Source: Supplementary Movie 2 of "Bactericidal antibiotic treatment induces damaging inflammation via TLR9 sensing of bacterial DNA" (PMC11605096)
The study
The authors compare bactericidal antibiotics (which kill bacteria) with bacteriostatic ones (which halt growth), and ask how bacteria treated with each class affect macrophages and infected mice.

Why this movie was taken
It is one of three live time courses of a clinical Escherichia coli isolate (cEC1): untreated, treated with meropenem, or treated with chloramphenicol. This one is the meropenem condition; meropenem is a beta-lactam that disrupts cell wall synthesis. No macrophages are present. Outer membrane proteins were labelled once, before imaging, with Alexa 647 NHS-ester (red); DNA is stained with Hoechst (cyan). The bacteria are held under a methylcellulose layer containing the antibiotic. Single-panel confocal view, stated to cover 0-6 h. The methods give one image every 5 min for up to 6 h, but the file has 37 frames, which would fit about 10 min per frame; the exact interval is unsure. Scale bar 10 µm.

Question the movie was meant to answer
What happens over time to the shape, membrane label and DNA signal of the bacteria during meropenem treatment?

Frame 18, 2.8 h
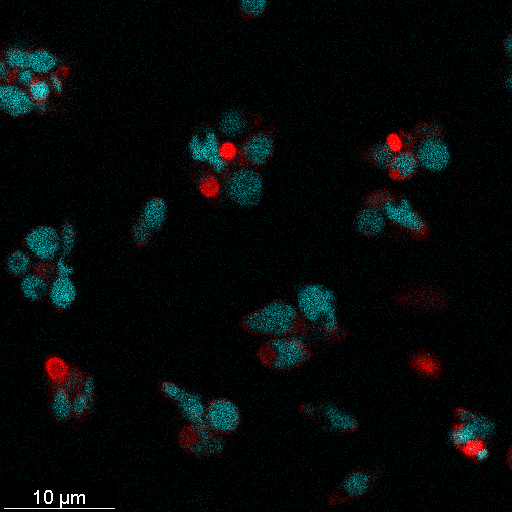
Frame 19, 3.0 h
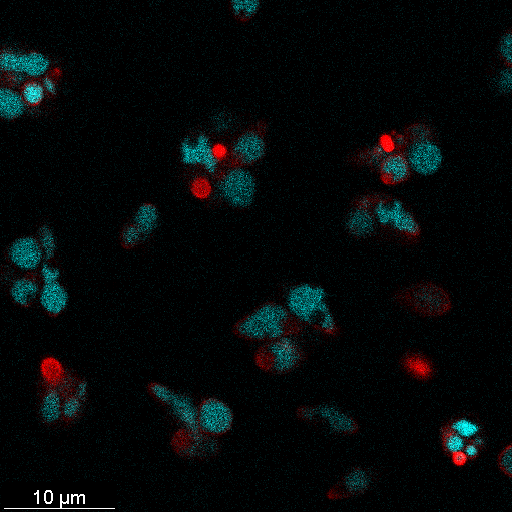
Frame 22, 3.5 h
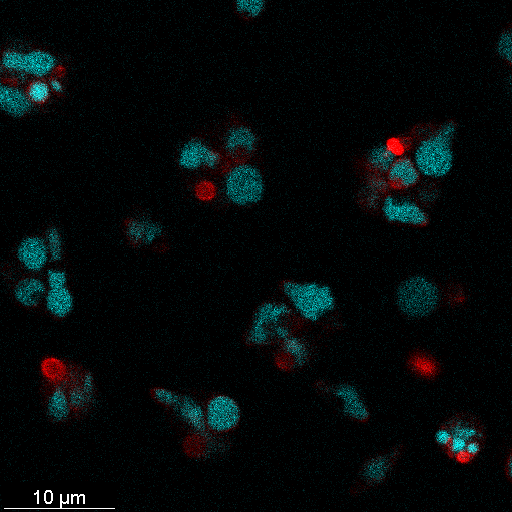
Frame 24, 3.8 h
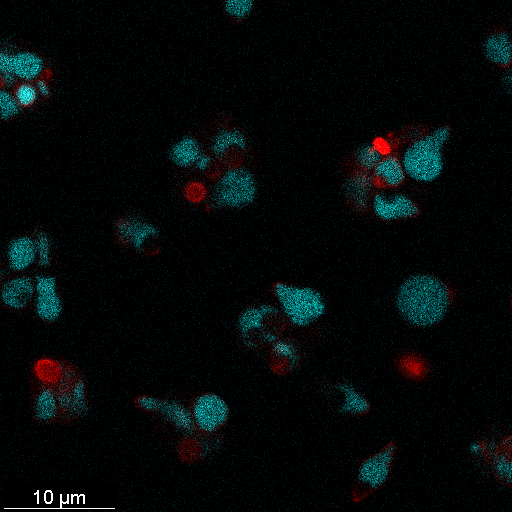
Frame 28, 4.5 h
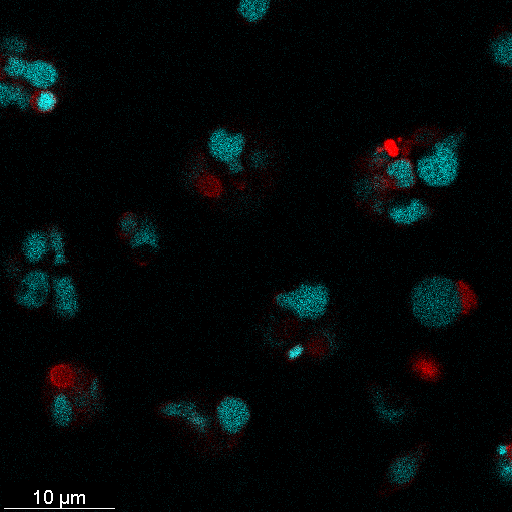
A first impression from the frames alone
A spheroplast may hatch out of its old labelled envelope within one frame interval. Seen: at 3.3 h this cell has a labelled rim around a weak Hoechst interior. At 3.5 h it is a large Hoechst sphere with no continuous rim and label only at one side. It then enlarges while that label stays as a patch. Gradual dilution should thin the rim over many frames, not replace it in one step. Inference: the old outer envelope may split and slide off as the inner-membrane-bound body is extruded. That would leave a sphere with much less original surface and an attached shed sac. Rotation or a focus change is a serious alternative because the cell had faded and returned earlier.

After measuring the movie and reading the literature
Swollen bacterium may slip its labelled coat
In one of six traceable meropenem-treated E. coli cells, a labelled coat that encircled the cell was seen about ten minutes later only as a sac on one side of a rounder, brighter-staining body, which may be the cell slipping out of its old coat or may be the cell turning in a single optical slice.

What cannot be tested comes first: choosing between release and rotation needs depth information, and the movie is one optical slice with frames about 10 min apart. The event is seen in 1 of 6 traceable cells.

This bacterium starts as a lone, strongly labelled rod. Between 1 and 2.2 h it swells into a pear with a closed red rim and a bright left pole. It leaves the slice around 2.3-2.8 h and returns by 3.0-3.3 h as a pear with a weaker closed rim and weak Hoechst. At 3.5 h there is a round Hoechst body with a separate red sac on its right.

The step is real. The rim away from the sac falls from 26-33 to 3.4 grey levels in one interval without a larger outline, so dilution is not the cause. A faint ring remains, about a tenth of the former rim. A neighbour and the rest of the field do not change. In-plane red falls to a tenth by frame 23 and returns to 40.8k at frame 28, mostly in one cap, against 45.9k before.

For release: the body lies left and the sac right of the old position, and two frames later the sphere is back in place. Radius grows from 1.81 to 2.19 µm in two frames. Core Hoechst, 31 at frames 20-21 and 24-35 when the cell was earlier in plane, rises to 48, 63 and 76. The edge is sharp at frame 22, though edge width scatters too much for this to weigh heavily.

For rotation: the cell had just been out of plane. At frames 20-21 a small, soft Hoechst disc sat inside a wide red outline, as a slice through a cup might. The sac clearly moved in depth. Rising radius and Hoechst could come from a slice nearing the equator. Another cell lost its rim simply as it left the plane. I put release at about 50% and rotation at 35%.

Loss of outer membrane, and its role in the Hoechst rise, are inferred and untested; the label marks old protein only. The paper reports Hoechst brightening in general.

Chloramphenicol shows nothing similar in six frames. In the untreated movie one rod becomes a compact Hoechst ball with a red cap between frames 7 and 8, and the ball then shrinks. Abrupt one-sided separation is therefore not specific to meropenem.

The paper and Fig. S8 show brightening and loss of integrity, not envelope separation. Parting of envelope and cytoplasm is known in penicillin-treated E. coli when an outer-membrane inhibitor is added, and fast bulging is well described. Fast z-stacks with separate membrane labels would decide it.

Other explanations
1. Rotation or focus change of a cell already partly unlabelled, its cup seen end-on at f19-21: about 35%. For: the out-of-plane excursion, the small soft Hoechst disc in a wide red outline at f20-21, the z-movement of the sac, and rising radius and Hoechst at f22-24, which a slice moving towards the equator would also give. Against: f20-21 is an in-plane pear with a left tail like f12-14; its Hoechst core (31) matches f8-13 (24-35), when the whole cell was in plane; f22 has a sharp edge, though edge width scatters from 1.68 to 2.66 in later frames, so this is weak; the rest of the field did not shift.
2. Labelled proteins swept into one cap, or a bulge covered by unlabelled outer membrane leaving the old envelope behind (the usual beta-lactam bulge): about 10%. For: a polar red cap already existed at f9-15 and label parts from cytoplasm in other cells. Against: it needs about 41 µm² of unlabelled surface within one interval (4πR², inference).
3. A different sphere entering the slice: about 5%. Against: by f24 the sphere is back at the pear's place relative to the neighbour.
4. Bleaching, drift or rescaling: excluded; the neighbour's red was 65.0k->61.5k across f21-22, within its usual scatter.

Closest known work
Nearest opened: PMC7991099 (passages): penicillin-treated E. coli become wall-less with a large periplasmic space; with an outer-membrane synthesis inhibitor added, the 'ears' come off, threads 'probably derived from the outer membrane' appear, and cells lyse. Same: envelope parts from the cytoplasmic body. Left as new, if release is right: it happens with meropenem alone, seen with an old-protein label, and the body goes on enlarging with the coat attached.
PMC8372035 (passages): beta-lactam bulging in seconds, swelling in minutes, then lysis; no envelope label.
PMC8853513 (passages): meropenem spheroplasts of Enterobacter, presumably held by the outer membrane; many E. coli lyse rapidly.
PMC6463199 (passages): giant E. coli protoplasts; no shedding event in the passages read.
PMC11612287 (abstract opening only): complement causes outer-membrane fractures and swelling.
Older lysozyme/EDTA work on protoplasts leaving the envelope is recalled from memory, not checked.

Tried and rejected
Dilution by growth: rejected. Field-wide focus or display change: rejected.
Repeats in the main movie, 5 other cells that could be followed: bottom cell keeps its tapered red outline to about f27; top-right sphere keeps its rim f5-14 and top-middle one f4-13; one of the lower pair keeps a thin rim as it brightens; the bright ring cell at left loses rim and Hoechst together at f14-17, as a cell leaving the plane would. None repeats the step, and the last shows that focus alone can remove a rim. Crowded clusters could not be traced. An automatic trace of a second sphere hit its window border and is discarded.
Round-body count in six sampled frames: meropenem has round Hoechst bodies in five, chloramphenicol none, untreated two (one of 5.7 µm, possibly a merged microcolony, not checked).
'The body stays whole' was dropped: Hoechst core falls 72% from f24 to f37, more than the 48% that the volume rise from 24.0 to 29.9 px would give, so leakage, bleaching or focus is possible.

